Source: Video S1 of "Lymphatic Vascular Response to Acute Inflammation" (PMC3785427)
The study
The authors induce an acute allergic skin inflammation (cutaneous hypersensitivity, by oxazolone on the skin) in wild-type C57B/6 mice and examine the lymphatic endothelial cells, the lymphatic vessels and lymph transport before and after it.

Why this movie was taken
It is the pre-treatment recording, the baseline for similar movies of inflamed and contralateral sides. The anaesthetised mouse received the near-infrared dye ICG (indocyanine green) in the skin at the base of the tail. The vessel of interest conducts lymph between the inguinal lymph node (LN, labelled) and the axillary lymph node (not labelled). Single panel; the arrow marks the head direction (up). Green is pseudo-colour for ICG fluorescence, brighter where there is more signal; it is not a cell marker. Exposure 200 ms per frame; the printed clock runs from 0.00 to 54.86 s over 201 frames, about 0.27 s apart. The scale bar is labelled "cm" (presumably 1 cm). Which flank is shown is not stated.

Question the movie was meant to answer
Does the dye signal along the vessel change over time before treatment, and if so where, in which direction and how often?

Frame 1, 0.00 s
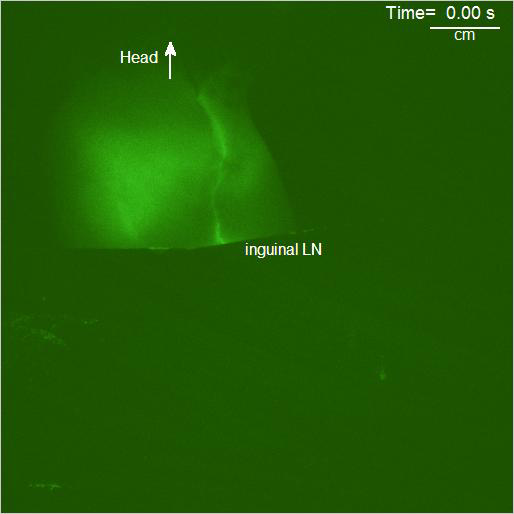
This is a collecting lymphatic in a mouse's flank, carrying lymph from the inguinal node toward the axillary node. ICG injected at the tail base binds proteins in the tissue fluid, enters blind-ended lymphatic capillaries and drains to the inguinal node, so its fluorescence tracks lymph rather than any cell type. Known from other work, such collectors are chains of lymphangions, segments of endothelium wrapped in contractile muscle and separated by one-way valves. Pacemaker depolarisations let calcium into the muscle, each segment squeezes, and the valves turn that squeeze into headward flow. The recording tests how often and in which direction this pump works before oxazolone inflames the skin.

Lymph already carries dye along about 2 cm of vessel, but unevenly: a bright stretch beside the node, a thin, faint middle, and a broader bright stretch headward. The bright stretches probably hold more dyed lymph and the faint one is probably emptied or constricted, though vessel depth could also alter brightness. One frame cannot show contraction or flow. The broad glow beside the vessel is probably scattered light from deeper ICG, perhaps in the liver, which clears the dye. The sharp cutoff at the node suggests the tailward skin is masked, so its darkness does not mean absence of lymph.

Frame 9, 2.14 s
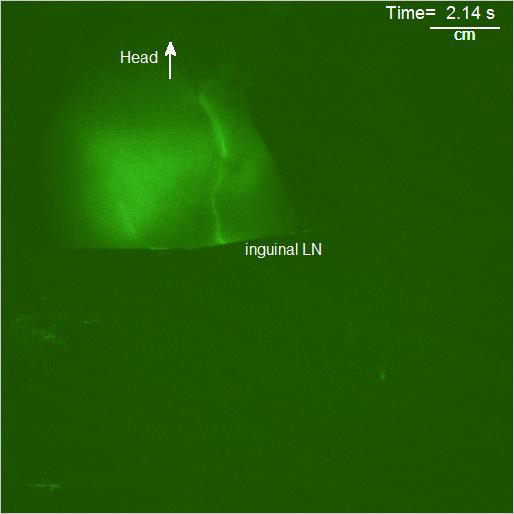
The vessel segment beside the inguinal node appears to be ejecting its lymph headward, the first sign of pumping in this recording. Its bright column holds for most of the first second, then thins and dims by about 1.3 s, while the faint middle stretch becomes easier to follow, as if dyed lymph were passing into it. A muscle squeeze lasting about a second would do this: the valve on the node side closes and the headward one opens. Neither the wall nor the valves are resolved, and slackening inflow from the node could also dim the segment.

The headward stretch stays full, and its tailward end becomes somewhat brighter and more blunt, with its boundary in the same place. A closed valve there, holding lymph against backflow, is a plausible explanation. That end brightens slightly at about the same time as the nodal segment dims and before the middle has emptied, so this lymph probably came from an earlier stroke. No discrete packet can be tracked between segments, so headward transport is inferred, and one emptying gives no rate.

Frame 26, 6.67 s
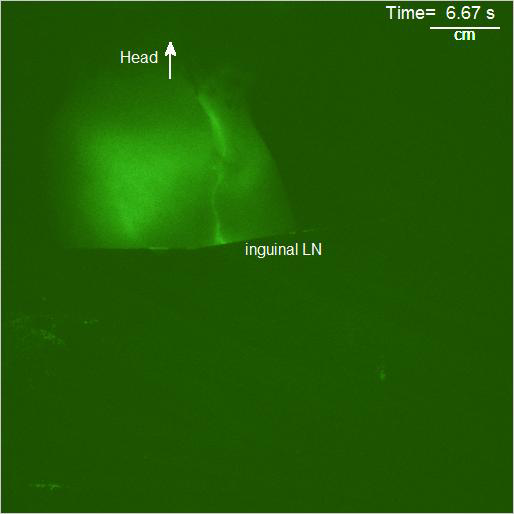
The lymphatic finishes its first delivery and its nodal segment empties a second time, which strengthens the case for rhythmic pumping. From about 3.2 to 4 s the stretch between bend and junction empties while the junction and the tailward end of the headward segment brighten, about 2 s after the nodal segment first dimmed, as expected if a squeeze passed that lymph headward. Meanwhile the dyed column beside the inguinal node refills by 4.5 s, probably as its muscle relaxes. From about 5.3 s it narrows again and the middle becomes traceable as a thin, beaded thread. The two emptyings are roughly 5 s apart, but one interval does not establish a rate.

The headward segment squeezes too. Its tailward end dims from about 5.4 s, the stretch just beyond brightens briefly near 5.7 s, and by 6.67 s the brightest lymph lies farther headward still. That sequence is a packet moving headward, probably ahead of a contraction starting on the node side; uneven dye alone would not shift in that order. The brief tissue-wide shift and blur at 4.77 s is probably a breath, not a pump stroke.

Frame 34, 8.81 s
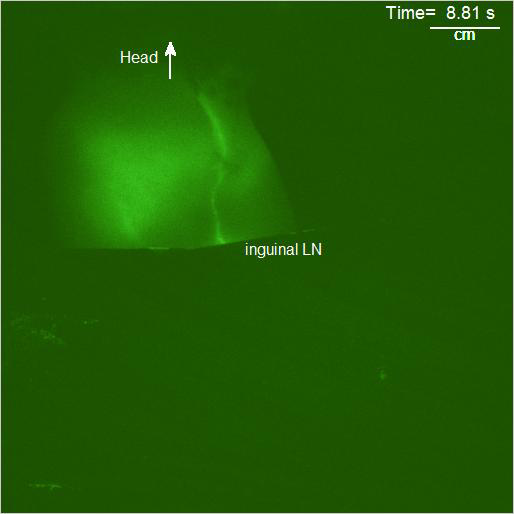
The lymphatic pauses with its lymph held in the middle stretch. The nodal segment stays narrow from 6.67 to 8.81 s, and the thread between bend and junction keeps a steady brightness, so the second stroke has moved lymph into the middle but not across the junction. The nodal muscle may still be partly contracted, or inflow from the node may be slow. The first refill also took up to about 3 s, so this pause does not yet break the rhythm.

The headward segment has largely emptied at its tailward end, which stays dim through 8.81 s, while the lymph it pushed headward by 6.67 s slowly fades farther along. That lasting loss supports a real contraction there rather than a passing change in dye content. Why the held lymph does not follow is unclear: the headward muscle may still be contracted, or the pressure behind the junction may be too low to open a valve.

At 6.92 s the tissue shifts and blurs, and the broad glow briefly brightens and moves tailward. A breath pushing the liver tailward would do this, and it comes about 2.1 s after the previous one, faster than the nodal emptyings.

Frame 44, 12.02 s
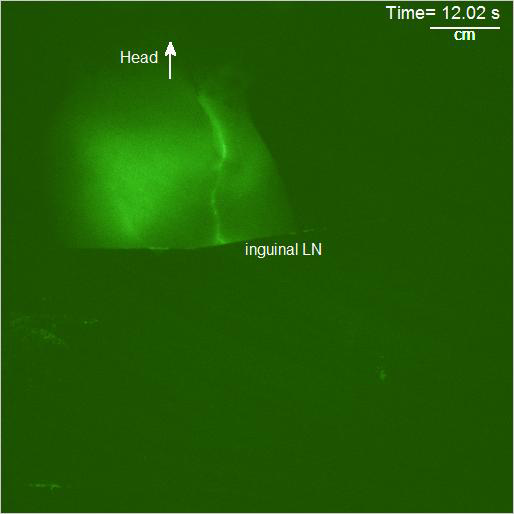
The lymphatic's nodal segment completes a third cycle, and lymph now crosses the junction into the headward segment. Dyed lymph refills the nodal segment from about 8.8 to 10 s, then its column dims from about 10.8 s and is low by 11.7 s, a fall at least as large as in the first two strokes. At 11.46 s the lymph held between bend and junction is already leaving, the junction brightens, and the tailward end of the headward segment begins to fill; by 12.02 s the brightest signal lies there. The transfer follows the nodal emptying within about 0.7 s, sooner than the first delivery, probably because the middle was still loaded from the second stroke. That order fits a squeeze pushing lymph across a valve that then holds it, although the valve itself is not resolved.

The pause seen at 8.81 s was therefore slow filling and held lymph, not arrest. This emptying follows the second by roughly 5 s, similar to the first interval. Muscle stretch is known to influence lymphatic pacing, so filling may help time the next squeeze, but this recording cannot test that.

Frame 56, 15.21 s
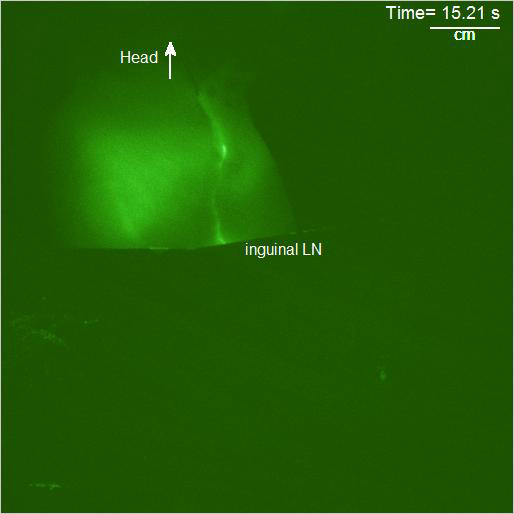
The lymphatic's headward segment is redistributing its lymph while its nodal segment starts to refill. From about 13.9 s the long bright column in the headward segment shortens toward its tailward end, leaving a compact bright spot there by 14.4 s that persists to 15.21 s, while the stretch beyond it dims. A squeeze of the headward segment could do this by driving most of its lymph onward while a closed tailward valve traps the rest in its pocket. Brief backflow against that valve, or less-dyed lymph diluting the column, would look similar, and no packet is seen leaving headward.

Meanwhile the middle thread fades and dyed lymph brightens the vessel next to the node from about 13.6 s, as expected if its muscle is relaxing after the third stroke; it has not yet emptied again. The breath at 13.33 s shifts the tissue only briefly, whereas the spot sharpens after the tissue settles, so breathing motion does not explain it.

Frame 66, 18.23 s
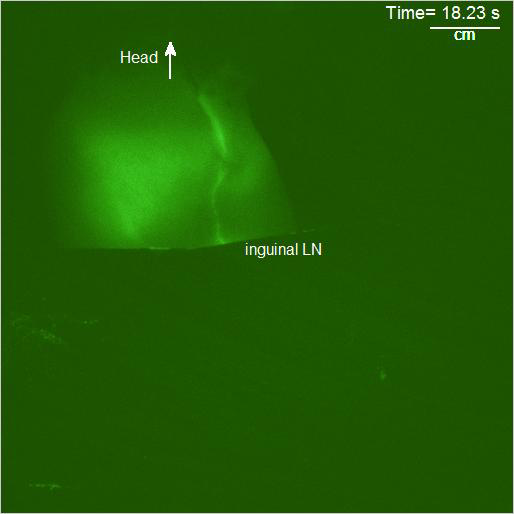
The lymphatic's nodal segment completes a fourth cycle. Dyed lymph brightens it through about 16.3 s, then its column narrows by 17.1 s, and by 18.23 s little bright lymph remains beside the node. The middle thread is clearer from 16.6 s and its headward end is brighter by 18.23 s, just short of the headward segment, consistent with another squeeze passing lymph headward. This emptying follows the third by roughly 6 s, so the four are spaced about 5 to 6 s apart: repeated but somewhat irregular, near 11 per minute.

The headward segment's compact spot empties after 16.05 s, and its lymph appears to move headward: as the spot dims, the stretch just beyond it brightens by 16.4 s, then the stretch beyond that by about 17 s, leaving a longer, smoother column that is dim at its tailward tip. The muscle beyond the spot has probably relaxed and admitted the pocketed lymph, perhaps helped by a squeeze of the pocket itself. Because the column returns before the nodal segment narrows, the fourth stroke did not supply it. The blur at 17.56 s is probably a breath and does not explain the lasting changes.

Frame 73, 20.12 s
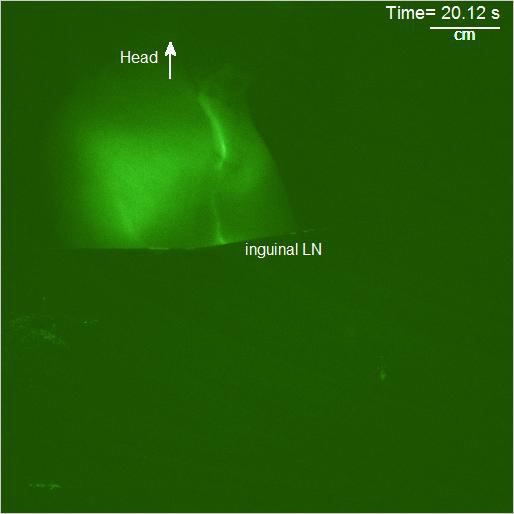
The lymphatic's middle stretch now empties from the node side headward, the clearest transfer between segments so far. Just after the fourth nodal stroke, its bright lymph reached almost to the headward segment. By 18.78 s the thread behind has faded and the remaining lymph is concentrated at its headward end; by 19.57 s only a short remnant is left at the junction, while the tailward end of the headward segment brightens and stays bright at 20.12 s. A contraction travelling headward along the muscle, emptying lymph through a one-way valve at that junction, would produce this order. Recoil after the nodal squeeze could also drain the middle, and neither wall nor valve is resolved.

This strengthens the inference of headward transport: the fourth stroke refills the tailward end of the headward segment, which had just emptied, about 2 s after the nodal segment dimmed. Dyed lymph also begins to brighten the vessel beside the node, probably the start of another refill. The breath at 19.85 s is too brief to explain either change.

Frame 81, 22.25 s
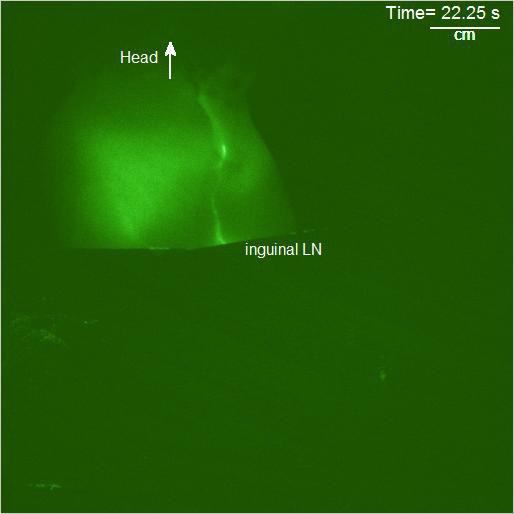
The lymphatic's headward segment contracts soon after being topped up, and a packet of lymph can be followed headward along it while the nodal segment refills. From about 20.2 s the column dims first just beyond its tailward tip; the dimming then sweeps headward, reaching the middle of the segment by 21.2 s and its headward end by about 21.6 s. The headward end brightens before it dims, peaking near 21.0 s. This front covers about 5 mm in a little over 1 s, around 4 mm/s if the bar is 1 cm, as expected if a contraction drives lymph ahead of it; wave and flow cannot be separated.

A compact bright spot remains at the tailward end from 20.9 s and persists at 22.25 s, probably lymph held in a pocket by a closed valve. A similar spot formed near 14.4 s, likewise about 3 to 4 s after a nodal emptying, but then the headward part dimmed first.

Beside the node, dyed lymph brightens and extends headward through 22.25 s. Its muscle is probably relaxed and filling; a fifth emptying has not occurred. The two segments thus seem to work out of phase, one filling while the other squeezes.

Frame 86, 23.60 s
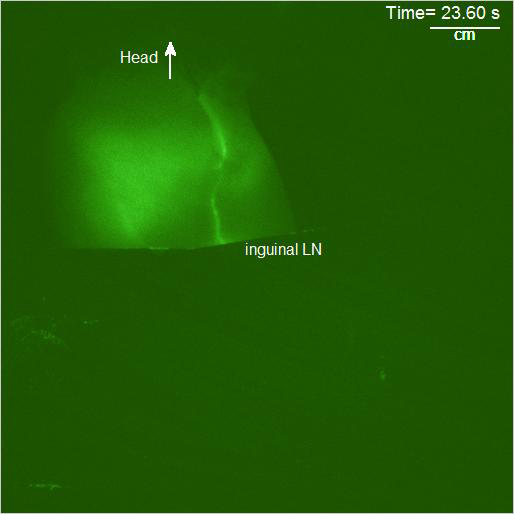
The lymphatic's headward segment is probably relaxing, while the nodal segment begins its next stroke. The compact spot at the headward segment's tailward end dims from about 23.1 s as the stretch just beyond it brightens, and by 23.60 s its lymph forms a longer, smoother column reaching headward. The spot after 14.4 s ended the same way, also after roughly 2 s. That repeat supports a squeeze-and-relax cycle, about 7 s apart on this pair. Because the vessel just tailward of the junction remains faint, the column re-forms mainly from lymph already in the pocket, and because it extends from the spot headward, backflow from farther along is a poor explanation.

Beside the node, the column lengthens and brightens into the middle stretch, as far as its bend, while lymph right beside the node starts to dim from about 23.2 s. This is probably the start of a fifth squeeze, although the segment has lost only about a quarter of its peak signal.

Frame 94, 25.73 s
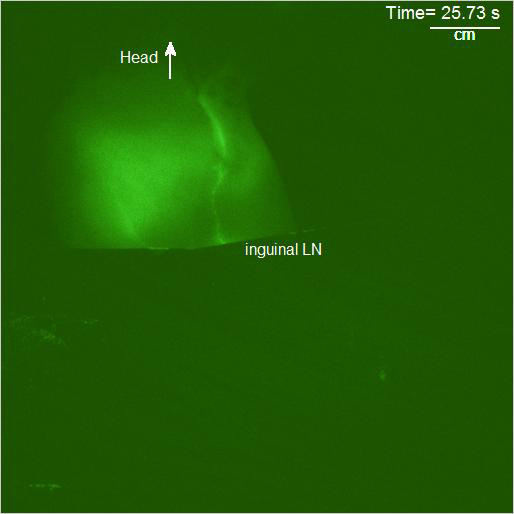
The lymphatic's nodal segment makes its fifth stroke, and this time dyed lymph can be followed headward through the middle stretch. The column reached the bend at 23.60 s; by 24.37 s it is dimming beside the node as lymph brightens beyond the bend, and from 24.66 s the brightest part of the middle lies progressively nearer the junction. A muscle squeeze that starts near the node and spreads headward would do this. The front covers roughly 5 mm in about 1.5 s, around 3 to 4 mm/s if the bar is 1 cm, though contraction wave and lymph flow cannot be separated.

This emptying follows the fourth by about 6.5 s, the longest interval yet, and brings the average just below 11 per minute. A small bright remnant stays beside the node. The headward segment keeps a long column, but its tailward tip loses about half its signal by 24.9 s while the stretch beyond brightens. The pocketed lymph has probably moved headward, clearing the tip before new lymph arrives. Delivery across the junction is not yet shown.

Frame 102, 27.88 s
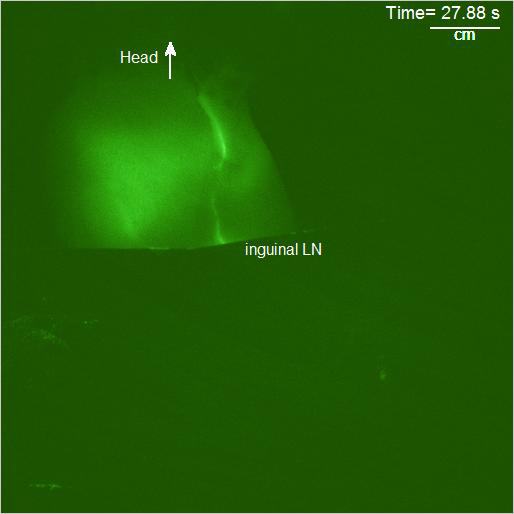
The lymphatic completes its fifth delivery: the middle stretch empties headward and the headward segment is topped up. By 26.54 s the lymph between the bend and the junction has faded, leaving a small remnant at the junction, while the tailward end of the headward segment brightens and stays bright through 27.88 s. The same order followed the fourth stroke, again with a lag of roughly 2 s after the nodal segment began to empty, so transfer across this junction now looks repeatable and supplies the delivery not yet shown at 25.73 s. A contraction sweeping headward, with a one-way valve holding the lymph it passes, fits best, though the valve remains unresolved. The blur at 26.01 s is probably a breath; the redistribution outlasts it.

Beside the node, lymph brightens again from about 27.1 s and extends part-way to the bend, probably as relaxed muscle lets the segment refill. The headward segment still holds a long column, so its own next squeeze is not yet evident.

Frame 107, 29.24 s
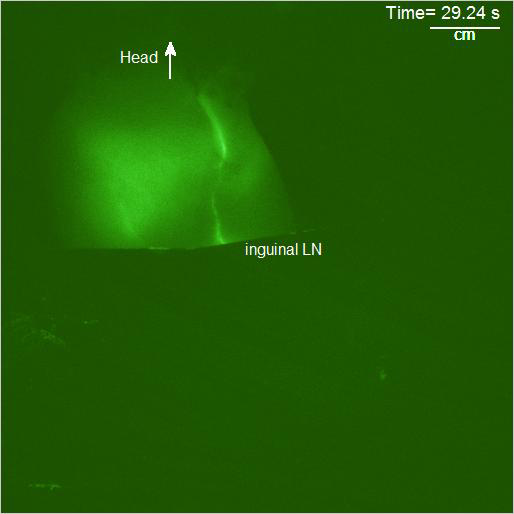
The lymphatic is filling between strokes. Dyed lymph keeps its bright base beside the inguinal node, and the column toward the bend becomes slightly more continuous by 29.24 s, as expected if relaxed muscle is letting lymph in from the node. Beyond the bend the vessel holds only a faint trace and the junction remnant thins, so a sixth stroke has not visibly begun.

The headward segment keeps its long column, brightest at its tailward end, so the lymph just delivered is being retained. Its compact spot formed 3 to 4 s after two earlier nodal emptyings; about 6 s after the fifth began, it has not. That loosens the timing I suggested between the two segments, which may pace themselves partly independently.

The blur and tailward shift of the glow at 28.15 s, reversed by the next frame, are probably a breath. Breaths noted so far fall near multiples of 2.1 s, steadier and faster than the nodal strokes, so breathing alone does not set this pump's rhythm.

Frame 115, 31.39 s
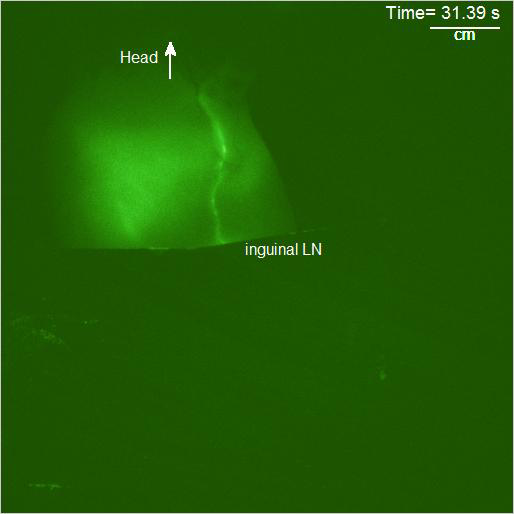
The lymphatic's nodal segment makes its sixth stroke, again sending lymph headward. Its dyed column reaches past the bend from about 30.3 to 30.6 s, then narrows and dims beside the node by 31.13 s, while a continuous, slightly beaded thread forms through to the junction, which is brighter by 31.39 s. A squeeze spreading from the node would produce this order. The breath at 30.33 s coincides with the onset, but the redistribution outlasts it. This emptying follows the fifth by roughly 7 s, putting the average near 10 per minute.

The headward segment has not yet been topped up; instead it is losing lymph. Its middle dims first, from about 30 s, and loses roughly a third of its signal by 31.1 s, with the brightest lymph left at its tailward tip by 31.39 s. Its muscle may be starting a delayed squeeze from a site partway along, overlapping the nodal stroke; if so, the two segments do not keep a fixed alternation. Partial drainage headward would look similar.

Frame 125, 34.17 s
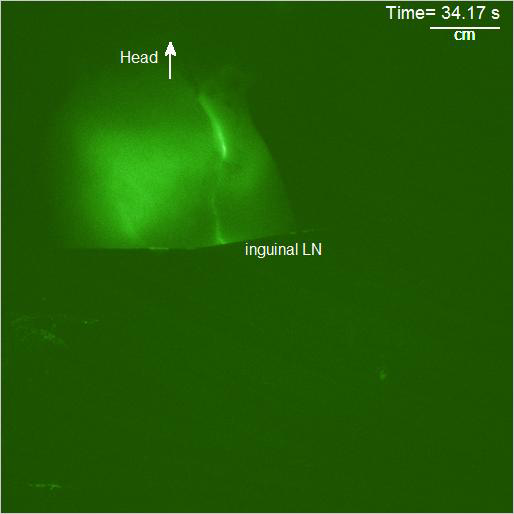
The lymphatic completes its sixth delivery across the junction, the third in a row with the same order. The middle thread drains from the node side: by 32.17 s lymph is brightest just short of the junction, and by 32.69 s most of what remains is a compact remnant there. That remnant shrinks from 33.36 s and is almost gone by 34.17 s, while the headward segment brightens most at its tailward end. The lag from nodal emptying is again about 2 s, as expected if a contraction sweeps headward and a one-way valve retains what it passes, though recoil could help drain the thread.

Before this refill the headward segment's bright tip lost about a third of its signal by 32.2 s instead of lasting as a compact spot, after its middle had dimmed. The segment therefore emptied partially, probably by a squeeze that this time left no pocket behind, and the space it cleared may have eased the lymph's entry.

Beside the node, dyed lymph brightens again from about 33.4 s and reaches toward the bend, probably as relaxed muscle lets it refill. No seventh stroke is visible yet.

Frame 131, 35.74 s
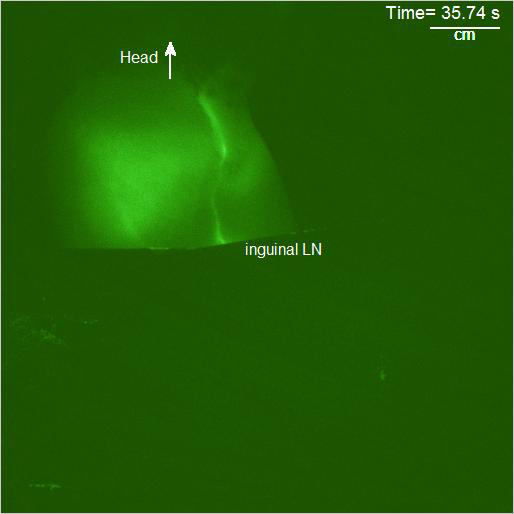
The lymphatic's headward segment drives a packet headward while its nodal segment refills. From about 34.7 s the bright core just beyond the headward segment's tailward tip dims, losing more than a third of its signal by 35.74 s, and the tip follows from about 35.2 s. Over the same second the segment's middle reaches its brightest and its headward end is still brightening. Lymph is therefore being shifted headward, not simply mixing in place: a contraction starting near the junction would do this, with a closed valve behind it. The nodal segment had emptied about 4 s earlier, close to the delay before the contraction seen from 20.2 s, but this time no compact spot is left behind, so the pocket empties too.

Beside the inguinal node, the dyed column becomes fuller and smoother from about 35.2 s, reaching the bend more continuously by 35.74 s, probably because relaxed muscle is letting lymph in from the node. The path beyond the bend stays faint, so a seventh stroke is not yet visible, about 5 s after the sixth emptying.

The brief blur and tailward shift of the broad glow at 34.45 s, two breath intervals after 30.33 s, is probably a breath; the slower changes continue after it.

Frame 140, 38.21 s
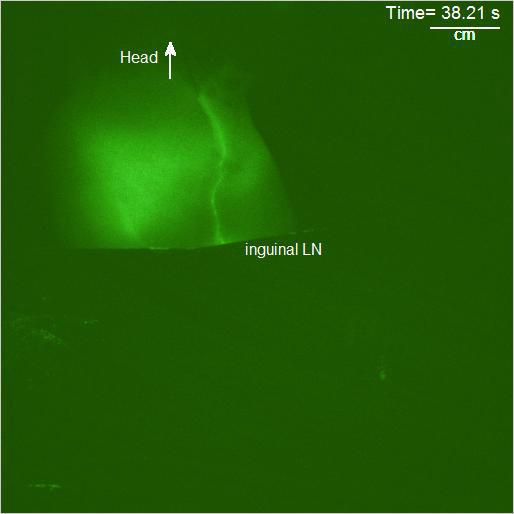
The lymphatic's nodal segment makes its seventh stroke just after the headward segment has emptied. The packet in the headward segment passes its headward end, which is brightest near 36.1 s and then dims, and by 37 s the segment is faint along its whole visible length, its tailward end less than half as bright as at 34.17 s. This completes the squeeze begun near 34.7 s; the front took about 1.5 s to cross 5 mm. Lymph has left toward the axilla, though its arrival there is out of view.

Dyed lymph extends past the bend from about 36.9 s, and by 37.9 to 38.21 s the column beside the inguinal node is narrower and dimmer, while a continuous, slightly beaded thread reaches the junction. A squeeze spreading headward from the node would do this, as in the fifth and sixth strokes. The tissue shift at 36.62 s is probably a breath, too brief to explain the lasting redistribution. This emptying follows the sixth by nearly 7 s. The last three intervals are all about 6.5 to 7 s, longer than the early ones, so the rhythm seems to have slowed and steadied near 9 per minute. Delivery across the junction is not yet visible.

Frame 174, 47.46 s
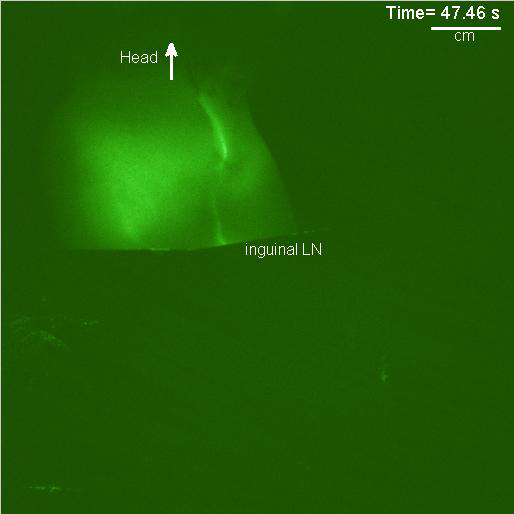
The lymphatic completes its seventh and eighth deliveries, with a contraction of the headward segment between them. From 38.5 to 40 s the middle stretch drains and the tailward end of the headward segment brightens again, restoring the core missing at 38.21 s. The nodal segment refills slowly, mostly from about 41.5 to 43.6 s. The headward segment then squeezes: from about 42.3 s its tailward half dims while its middle and headward end brighten briefly, peaking near 42.8 s, a packet moving headward as near 21 and 36 s.

The eighth nodal stroke follows. Lymph beside the inguinal node dims from about 44.0 s as it brightens at and beyond the bend; the middle then drains from the node side, with lymph brightest between bend and junction by 46.04 s and only a remnant at the junction from 46.92 s. The tailward end of the headward segment brightens to a sharp-edged core that persists at 47.46 s. A contraction sweeping headward, with a one-way valve holding what it passes, again fits best, though recoil could help drain the thread. This stroke comes just under 7 s after the seventh, consistent with about 9 per minute. The breath at 45.23 s blurs the tissue, but draining continues after it settles.

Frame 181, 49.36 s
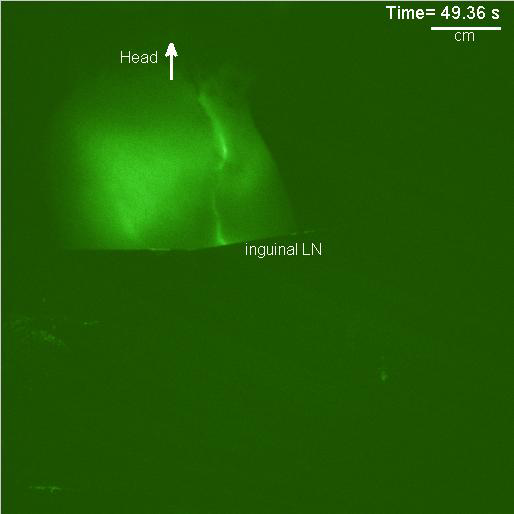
The lymphatic is between strokes: its nodal segment refills while the headward segment holds the lymph just delivered, then begins to lose it. Beside the inguinal node, dyed lymph brightens and its column becomes more continuous toward the bend by 48.8 to 49.36 s, probably because relaxed muscle is admitting lymph from the node. The path from bend to junction stays faint, so a ninth stroke has not visibly begun, about 5 s after the eighth began.

In the headward segment, the bright core persists through 48.8 s, but the segment's middle dims by about a quarter from 48.3 to 49.36 s, so the brightest lymph sits closer to the tailward tip. The same middle-first dimming occurred near 13.6 and 30 s, which favours a squeeze starting partway along the segment over chance dilution, although slow drainage headward remains possible. The remnant just tailward of the junction also remains, slightly clearer by 49.36 s, so either transfer was incomplete or a little lymph leaked back. The blur at 47.72 s is probably a breath; it reverses by the next frame, whereas the nodal filling continues.

